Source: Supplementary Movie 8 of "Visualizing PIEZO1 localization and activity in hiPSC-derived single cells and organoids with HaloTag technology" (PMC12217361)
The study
The authors edited human induced pluripotent stem cells (WTC-11) so that the mechanically activated, calcium-permeable channel PIEZO1 carries a HaloTag at its cytosolic end, near the pore. Dyes that bind the tag let them image the channel's position and activity in cells derived from this line.

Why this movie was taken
It is part of the test of a calcium-sensitive dye as a readout of channel activity. A live endothelial cell derived from the line is labelled with JF646-BAPTA HaloTag ligand (brighter when it binds calcium) and treated with 2 µM Yoda1, a chemical agonist of PIEZO1. One spot, chosen because it stays in place, is filmed by TIRF microscopy at 200 frames per second. Left: the image in grey; green dot, centre of the spot's track; green box, the 3 x 3 pixel region measured. Right: intensity in that box (camera units) against time, drawn as the movie plays. The clock runs from 0.00 to 9.98 s. Scale bar 300 nm.

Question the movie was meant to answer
How does the fluorescence at a single PIEZO1 spot behave over time in the presence of Yoda1?

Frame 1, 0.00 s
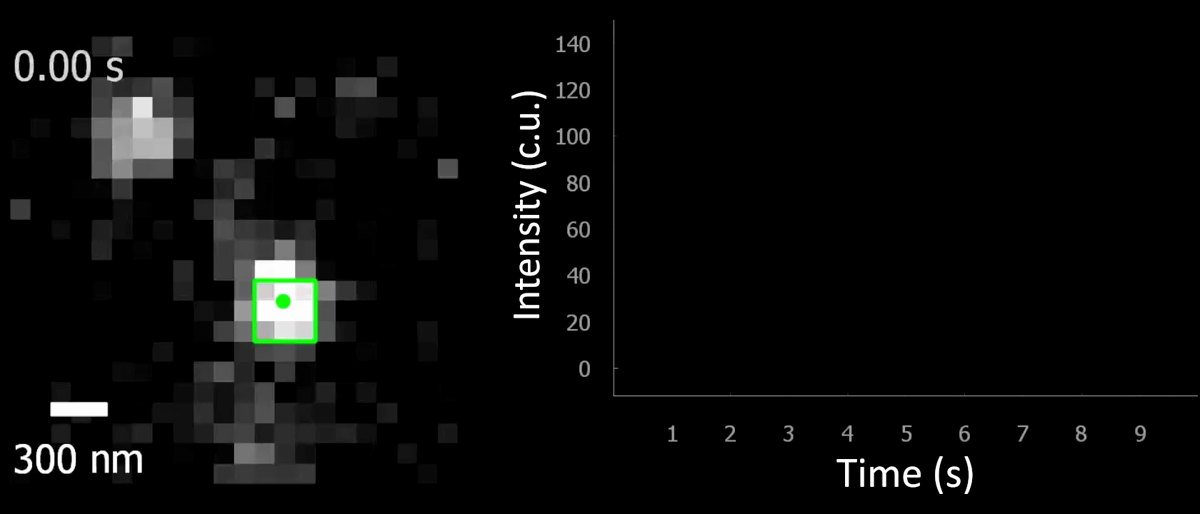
PIEZO1 sits in the endothelial cell's plasma membrane as a trimer, with three curved blades around a central pore. Other work shows that membrane tension, such as that produced by blood flow, flattens the blades and opens the pore. Calcium then enters down a steep gradient and forms a brief, concentrated cloud at the pore's inner mouth. Here each subunit can hold a JF646-BAPTA dye there through its HaloTag, so a trimer may carry up to three sensors that brighten as they bind calcium. Yoda1 favours the open state and lowers the tension needed, so a channel should open more often or for longer without an applied force. The experiment asks whether calcium at one nearly immobile PIEZO1 spot rises and falls as its channel gates.

At the start the measured spot is already bright, well above the surrounding membrane, so its sensors may be calcium-loaded beside an open pore. Brightness alone does not prove it: the dye binds calcium tightly (about 150 nM), and on another channel, Orai1, it kept some 40-50% of its signal with no influx [PMC13192893]. A second, dimmer PIEZO1 spot lies about 1.2 µm away, perhaps with less local calcium or fewer active dyes. The intensity trace is still empty, so one frame cannot separate an open channel from several clustered channels or from calcium that is raised more widely in the cell.

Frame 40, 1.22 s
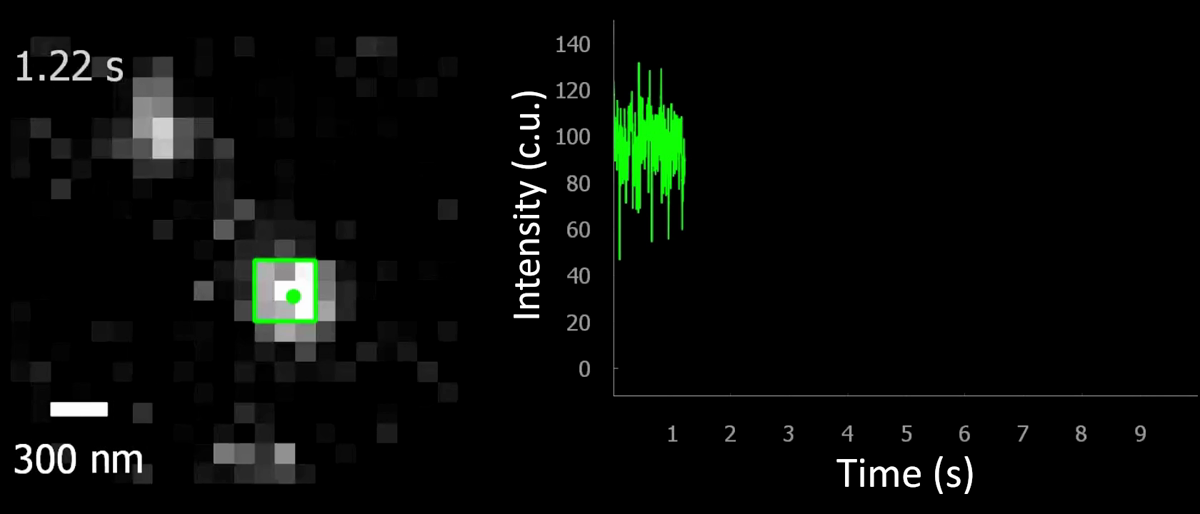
The PIEZO1 spot holds one high level for the whole first 1.2 s. Its JF646-BAPTA signal stays around 95 units, mostly between 75 and 120, and never comes near zero. Sensors kept loaded by an open or rapidly reopening channel would do this, and Yoda1 could be helping. But in bilayers with 1 µM Yoda1, single mouse PIEZO1 openings averaged about 55 ms, with closed gaps of about 3 and 57 ms [PMC4456433]. A plateau this long would need closures too short for the dye to follow, overlapping openings of several channels, or dyes that stay calcium-loaded without any gating.

The few dips to about 47-60 recover almost at once. They exceed the usual frame-to-frame noise, and the whole spot dims with them, so about half of the signal really is lost for a few milliseconds; a brief closure or one dye blinking off are both possible. PIEZO1 itself moves only about a pixel, roughly 0.1 µm, so it is probably confined in the membrane. The neighbouring spot stays fainter and more variable. Clustered channels or generally raised calcium remain possible until a clear step down appears.

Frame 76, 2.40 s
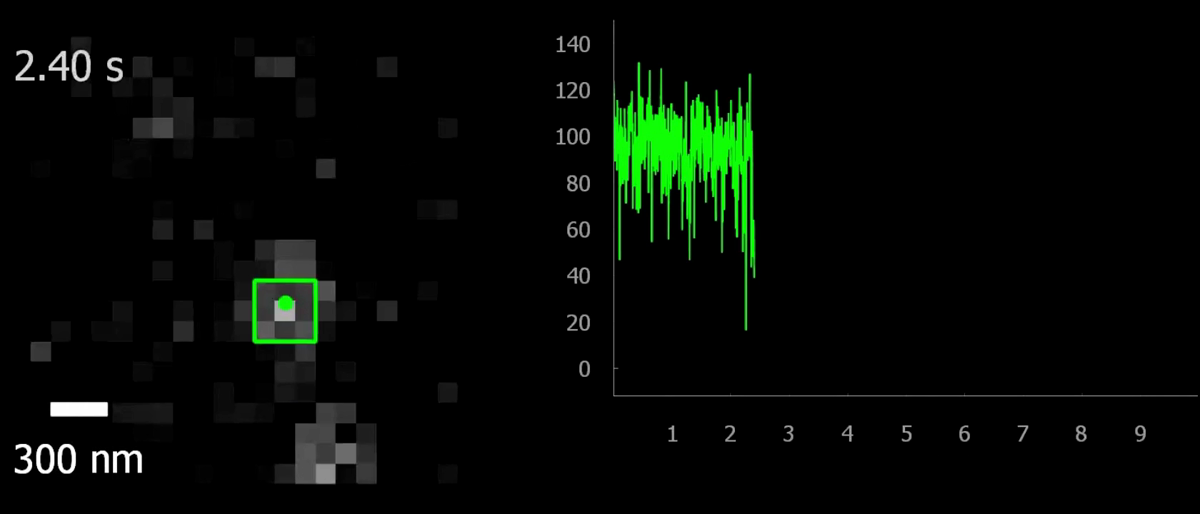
The PIEZO1 spot starts to leave its high level at the end of this interval. JF646-BAPTA holds near 90-95 until about 2.2 s, plunges to about 17 near 2.26 s, is fully bright again by 2.29 s, then falls to about 40-60 by 2.4 s. Channel closure could lower the signal, but it explains the plunge poorly. On Orai1 this dye took about 30 ms to dim after influx stopped and kept a visible signal, whereas its blinks went to full darkness within one 10 ms exposure [PMC13192893]. Blinking fits the speed better, although several dyes going dark together would be a coincidence.

The full recovery rules out permanent bleaching for the plunge; the second fall is too recent to tell. The dimmed spot remains near its tracked position, so lateral escape is unlikely. A spot at the lower edge stays visible, which argues against general focus loss.

The neighbouring PIEZO1 spot halves abruptly near 1.8 s while the measured one stays bright. That independence weakens the idea of cell-wide calcium, but separate channels and separately blinking dyes would both produce it.

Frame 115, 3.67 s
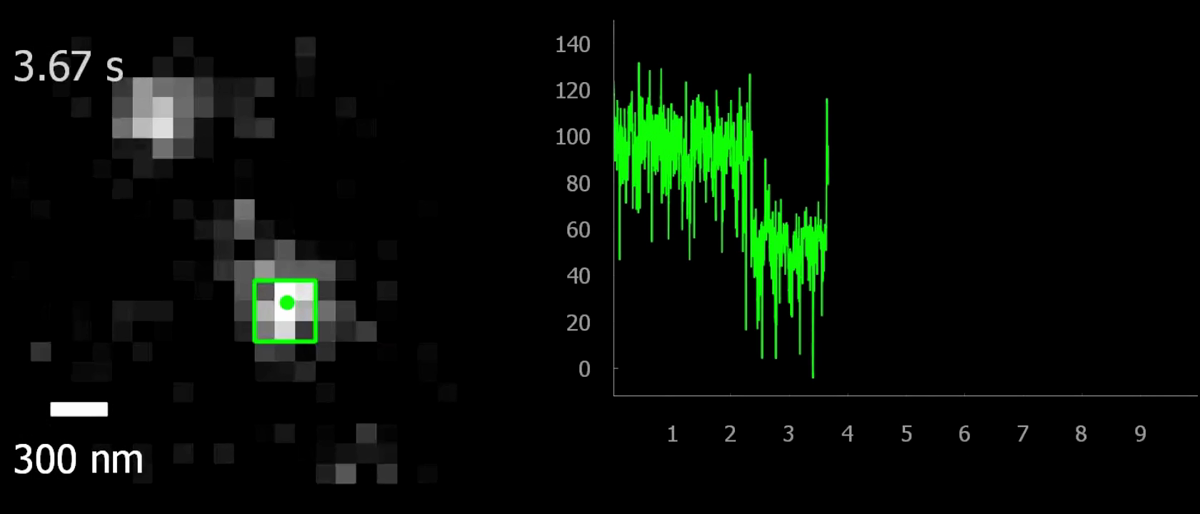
The PIEZO1 spot drops to about half its signal for some 1.25 s, then abruptly regains it. JF646-BAPTA lies near 40 units at first, reaches about 70 for 0.1 s near 2.65 s, then settles around 50 with brief dips toward zero, until a jump to about 115 at roughly 3.65 s. The recovery rules out permanent bleaching.

A lasting half level has several possible causes. The spot may hold two channels, one of which closed and reopened, or one of two active dyes may have gone dark and returned. A single channel that closed could also leave a half level, because JF646-BAPTA on Orai1 kept some 40-50% of its signal without influx [PMC13192893]. The short level near 70 hints at a third source, and a trimer can carry three dyes. A partly open pore is less likely, since patch recordings found no long-lived intermediate openings with Yoda1 [PMC5966384]. The dips toward zero lose even the signal a closed channel should keep, so they probably reflect dye blinking.

The neighbouring PIEZO1 spot brightens abruptly near 2.9 s while this one stays low, so neither cell-wide calcium nor focus explains both.

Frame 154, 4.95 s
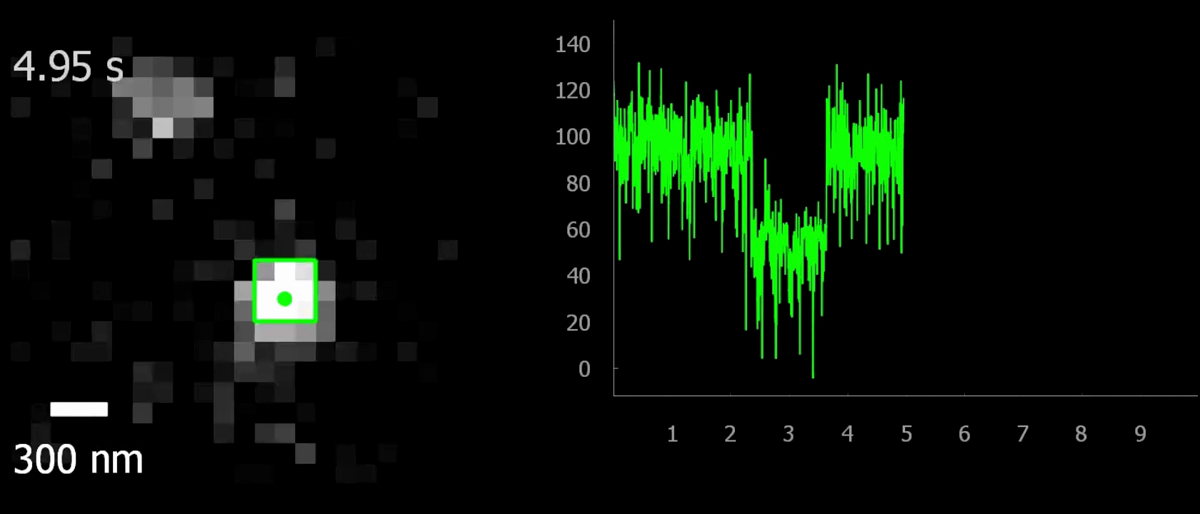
The PIEZO1 spot has gone back close to its original high level and stays there for the rest of this interval, about 1.3 s. JF646-BAPTA again averages about 92 units, so the low period was a reversible switch between two preferred levels. A second channel wandering in is less likely, since it would have to restore nearly the same brightness at the same place. The rise was abrupt, unlike a gradual cell-wide calcium increase. Nothing here shows that Yoda1 sets the long high period: in bilayers it lengthens single openings, but only to some tens of milliseconds [PMC4456433].

Several brief dips end near 50-55, close to the earlier half level, and recover at once. That fits one of two or more similar sources dropping out for a few milliseconds. Two channels gating separately and one of several dyes blinking still predict the same trace. The neighbouring PIEZO1 spot does not follow the rise; it flickers around a fairly steady level throughout, so whatever switched the measured spot acted locally.

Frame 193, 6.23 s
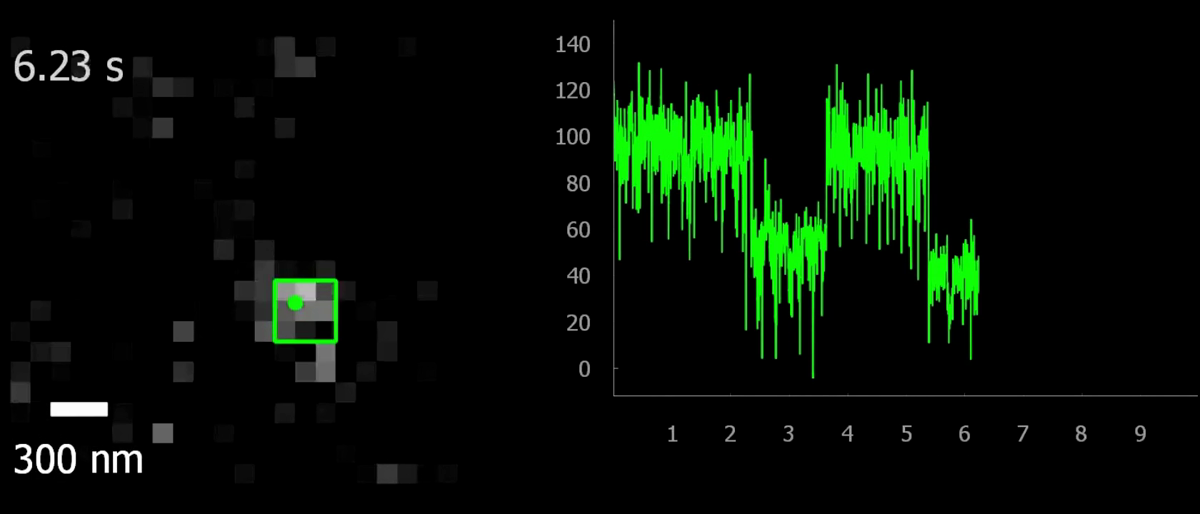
The PIEZO1 spot switches out of its high state a second time, after about 1.7 s in it. JF646-BAPTA holds near 90 units until about 5.4 s, plunges to about 11, then recovers only to roughly 40, where it stays for the remaining 0.8 s. The abrupt fall argues against gradual bleaching or a slow cell-wide calcium decline, and the spot remains in place, so PIEZO1 has probably not diffused away.

The return to a reduced level supports at least two preferred states. This one lies below the earlier 50, perhaps because of more frequent unresolved dark moments, partial dye loss or a small focus change. One of several channels closing, or dyes going dark, still fits.

The neighbouring PIEZO1 spot is bright at 5.36 s and drops to under a fifth of its level at 5.38 s, just as the measured one plunges, and it stays faint. A coincidence within about 30 ms weakens the case for purely local control. Chance is possible, but so is a shared change in calcium, membrane tension or membrane height above the glass. It was not a blank exposure, because faint signal remains at the lower edge.

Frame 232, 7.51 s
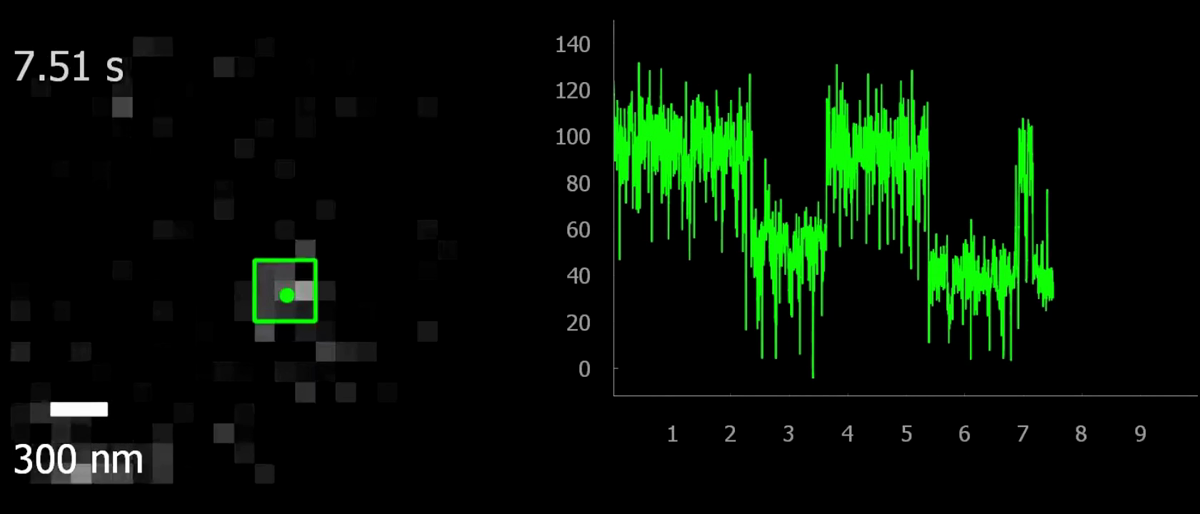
The PIEZO1 spot returns to its high level only for two pulses of about 0.1 s each. JF646-BAPTA stays near 37-40 units until about 6.9 s, rises abruptly to roughly 85-107, drops back to about 37 for some 30 ms near 7.06 s, rises again, and is low by 7.2 s. A single spike to about 77 follows near 7.4 s. High periods have now lasted from about 0.1 s to more than 2 s, as expected of random switching, though there are too few to be sure. In intact cells JF646-BAPTA on Orai1 blinked with bright and dark times of roughly 0.15-1 s [PMC13192893], so dye blinking alone covers much of this range.

Because the pulses regain nearly the original brightness, permanent dye loss is unlikely to explain why this low level is below the earlier 50. Dips to about 4-7 in the low state suggest that the remaining source also briefly goes fully dark. A second channel opening, or a blinking dye recovering, would both fit the pulses.

The neighbouring PIEZO1 spot vanishes from about 6.70 to 6.85 s and is still very faint during the pulses, so they belong to the measured spot alone. With so little signal left, it cannot show whether the shared drop near 5.38 s was chance.

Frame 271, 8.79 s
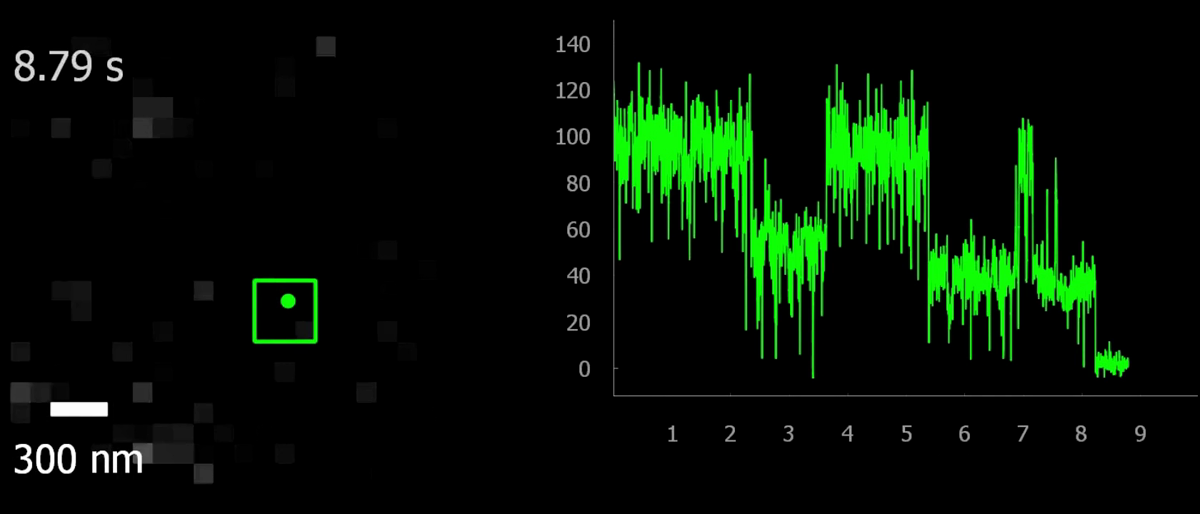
The PIEZO1 spot loses its remaining signal, its first lasting silence. JF646-BAPTA stays near 33-36 units, apart from one brief spike to about 90 near 7.6 s that probably marks a very short return to the high state. It touches about zero near 8.0 s, recovers, then falls in one abrupt step at about 8.2 s and stays near 3 for the remaining 0.55 s.

This quiet period shows the floor, so the earlier plunges to about 5 were real, brief losses of all signal. Closure of the last open channel is a poor explanation for a fall this deep: a working dye on a closed channel should still glow at resting calcium, at 20% or more of its calcium-loaded brightness, and should take some 30 ms to dim [PMC13192893]. The last active dye has therefore more probably bleached or entered a long dark state; only recovery could tell these apart. Faint signal persists around the neighbouring spot, against complete focus loss, and the sharp step makes slow lateral diffusion unlikely.

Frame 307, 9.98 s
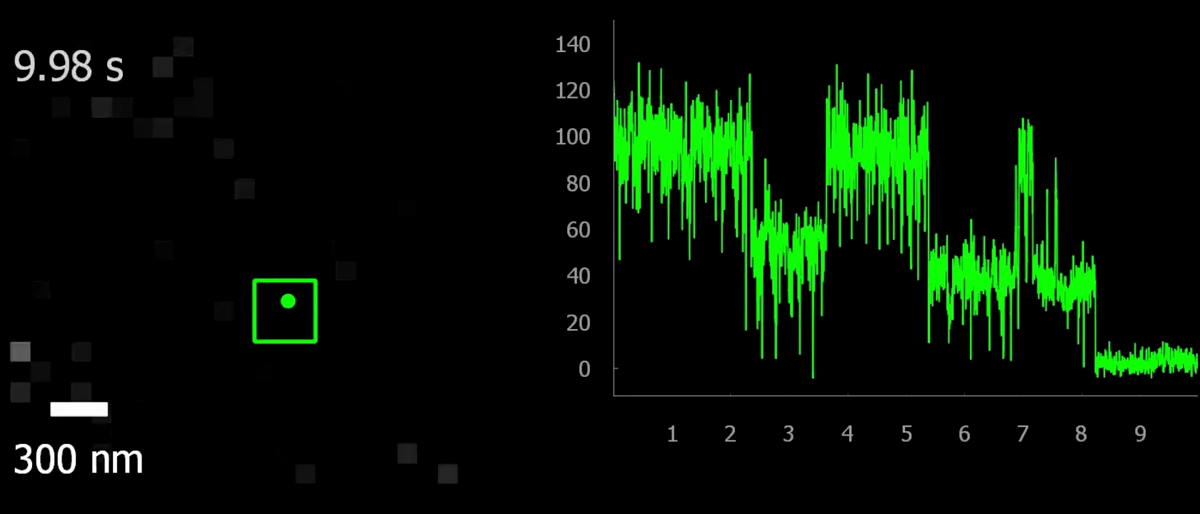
The PIEZO1 spot stays silent to the end of the recording. JF646-BAPTA remains near 3-5 units for about 1.8 s after the step at 8.2 s, with no recovery. Earlier losses of all signal lasted only milliseconds, so this one looks different in kind. Bleaching of the last active dye, or a long dark state of it, is now more likely than a closed or inactivated channel, whose dye should stay visible at resting calcium. The slight rise near 9.4 s is far below even the lower active level and is probably background. Without a calcium-independent label, a bleached channel and one that has left would look alike. Faint signal still flickers around the neighbouring PIEZO1 spot, against complete focus loss.

Over the 10 s, the spot's fluorescence switched abruptly and reversibly between about 95 and 35-50 units before this final loss. PIEZO1 gating in Yoda1 could contribute, but the trace alone cannot separate it from two or three dyes blinking on one channel, or from clustered channels.

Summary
PIEZO1 is a trimeric, mechanically activated channel. When its pore opens, calcium enters and should load the JF646-BAPTA sensors held near the inner mouth. Yoda1 favours the open state, so activity is expected without applied force.

The measured PIEZO1 spot held a high signal of about 95 units until about 2.3 s. It then fell to about 50, regained about 92 at 3.65 s and fell again, to about 40, at 5.4 s. Two pulses of about 0.1 s followed between 6.9 and 7.2 s, and single spikes near 7.4 and 7.6 s. At 8.2 s it dropped in one step to about 3 units and stayed there. PIEZO1 moved little while its signal could be tracked, so it was probably confined in the membrane. The abrupt, reversible switches could report channel gating, but the signal often went fully dark within an exposure or so. JF646-BAPTA on Orai1 does this by blinking, whereas closing a channel dims it only partly and over about 30 ms [PMC13192893].

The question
The fluorescence at this PIEZO1 spot flickers in steps rather than staying constant or fading smoothly. It moves between about 95 and 35-50 units, with dips lasting milliseconds, before a final silence. The movie answers that clearly for this spot: 2.40 s catches the first drop, 4.95 s the restored high state, 7.51 s the second low period after the short pulses, and 9.98 s the silence.

It only partly answers what the steps mean. The study's companion spot in vehicle was bright for only about a tenth of 10 s, near 27 units, and this one was bright for about four fifths. A Yoda1-treated cell in another of its movies also shows many more bright spots than an untreated one. That agrees with more local calcium in Yoda1, but these are single spots and cells, and the vehicle spot also switches in steps. Gating, dye blinking and bleaching remain unseparated here.

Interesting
1. Most dips in the high state stop near 45-60 units, whereas dips in the low state often reach near zero. Two or three sources may switch off separately, as clustered channels or several dyes on one trimer would. Complete darkness favours dyes. Moderately sure. Test: removing external calcium or blocking the pore should abolish gating steps; a calcium-insensitive HaloTag dye would show blinking and count subunits.

2. The measured and neighbouring PIEZO1 spots, about 1.2 µm apart, switch independently until 5.38 s, when both plunge together and the neighbour never recovers. Chance is quite possible, because both spots switch several times; a shared change in calcium, tension or membrane height is the alternative. Weak evidence. Test: look for shared steps across many spots while a calcium-insensitive membrane label reports height.

3. The low level slips from about 50 to 40 to 35, and high periods shorten from about 2.3 to 1.7 to 0.1 s. The dyes may be wearing out, the remaining source may differ each time, or PIEZO1 may be inactivating despite Yoda1. Uncertain, because few dwells could shorten by chance and focus also matters. Test: fit levels and dwells at many spots under different laser powers and Yoda1 doses.

